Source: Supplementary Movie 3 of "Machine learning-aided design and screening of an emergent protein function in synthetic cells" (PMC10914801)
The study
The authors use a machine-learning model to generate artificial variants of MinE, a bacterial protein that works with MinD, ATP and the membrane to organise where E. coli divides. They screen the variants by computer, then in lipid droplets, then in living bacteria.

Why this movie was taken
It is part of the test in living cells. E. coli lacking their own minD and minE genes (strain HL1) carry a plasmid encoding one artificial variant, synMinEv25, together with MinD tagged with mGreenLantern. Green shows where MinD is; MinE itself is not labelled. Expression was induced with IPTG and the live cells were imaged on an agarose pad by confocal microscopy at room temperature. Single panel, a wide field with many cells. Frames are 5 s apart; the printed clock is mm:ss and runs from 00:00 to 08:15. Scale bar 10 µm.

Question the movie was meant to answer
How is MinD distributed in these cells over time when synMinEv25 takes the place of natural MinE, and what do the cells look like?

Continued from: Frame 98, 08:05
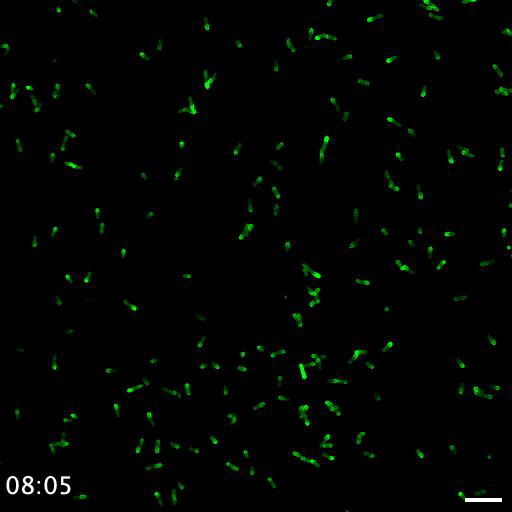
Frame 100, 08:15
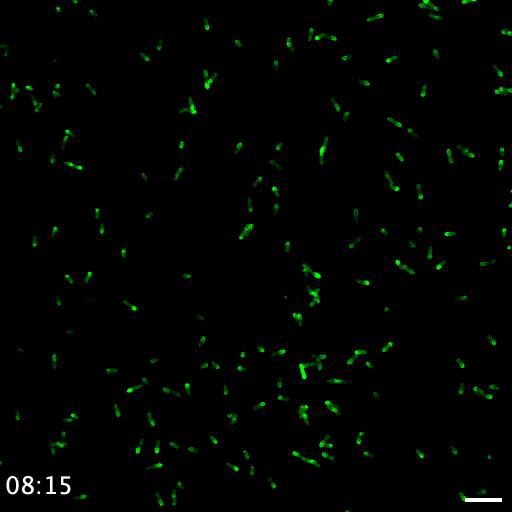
SynMinEv25 is still driving the cycle as the movie ends. In the long pair above centre, MinD leaves the bright upper end and is concentrated in the middle zone by 08:10-08:15, about 45 s after its last middle phase. Over the movie the lower end completed about two more cycles than the upper, roughly 38 s against 45 s each, which two separate cells explain and one standing wave does not. The long rod or pair right of centre shifts MinD from middle to ends, the upper more strongly; its two halves also run at different tempos, near 56 and 44 s. In a short rod just left of centre, MinD moves from the lower to the upper pole by 08:10.

The bright rod above the crowded group keeps its lower cap, as its slower cycle predicts, and the brightest rod stays filled.

The movie therefore shows sustained MinD oscillation in nearly all cells that can be seen separately, typically every 35-58 s with a median near 42 s. The few exceptions are some of the shortest rods, which switch irregularly, and the overfilled brightest rod. Mostly short rods are compatible with working division control, but FtsZ and division were not observed.

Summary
MinD bound to ATP collects on the inner membrane. In work on the natural system, MinE then triggers ATP hydrolysis and releases MinD, which recharges and rebinds elsewhere. Here synMinEv25 is the only MinE and is unseen, so its action is inferred from MinD.

At 00:00 most cells already hold MinD caps. By 00:15 many have switched poles, and by 01:20 MinD has capped both poles in turn in essentially every rod that can be seen separately. In the isolated rod left of centre, cycles take about 44 s and handovers about 10 s, fitting long cap growth followed by quick release and rebinding. Across the field the median cycle is about 42 s (most cells 35-58 s), somewhat longer in longer cells. The 9 µm rod above centre is probably two abutting cells: its upper part cycles in 45 s, its lower end in about 38 s. Two single rods 5-6 µm long change from pole-to-pole to ends-and-middle, one from about 04:20 and one from 05:40. The brightest rod stays filled throughout. Oscillation shows no damping by 08:15, implying continued ATP supply.

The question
With synMinEv25, MinD oscillates pole to pole in nearly all cells, and between middle and ends in a few long ones. The movie answers the distribution question clearly: 00:00-01:20 shows switching and return, 04:20-06:25 the change of pattern in two rods, and the rest its persistence. The companion movie with natural MinE gives a similar median cycle, about 38 s, so the artificial protein works at nearly the natural tempo. Cell appearance is answered partly. Most cells are rods of about 4 µm, with no filaments and few of the small round spots seen in the study's minicell variant. Only MinD outlines the cells, so septa and any unlabelled cells are missed. This is compatible with working division control, but no followed cell visibly separates, FtsZ is not shown and no MinE-free cells are imaged here.

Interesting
1. Tempo is cell-specific: about 44 s in the isolated rod and 60 s in the bright rod above the crowded group, while two of the shortest rods switch irregularly, one holding a pole for almost four minutes (01:40-05:30). The differences are secure. Length, MinE:MinD ratio or both could be the cause; in other work tagged MinD in cells below about 2.7 µm switches at random (PMC4446092). Tagging synMinEv25, with a check that the tag is harmless, or titrating each protein separately would test it.

2. In two rods MinD stops changing ends and starts loading both ends together (just right of the brightest rod from about 04:20, at the bottom edge from 05:40). The change is secure. It could mean a closing septum or a cell long enough for an extra zone; both are described for natural MinE (PMC4446092). Membrane dye, FtsZ labelling and photobleaching one half would separate them.

3. The brightest rod never visibly cycles while its neighbours do. Excess MinD may overwhelm synMinEv25, with moderate confidence, since much of its signal is saturated and could hide weak cycling. Lower-exposure imaging and photobleaching would show whether its MinD still turns over; following it for hours would show whether it divides.

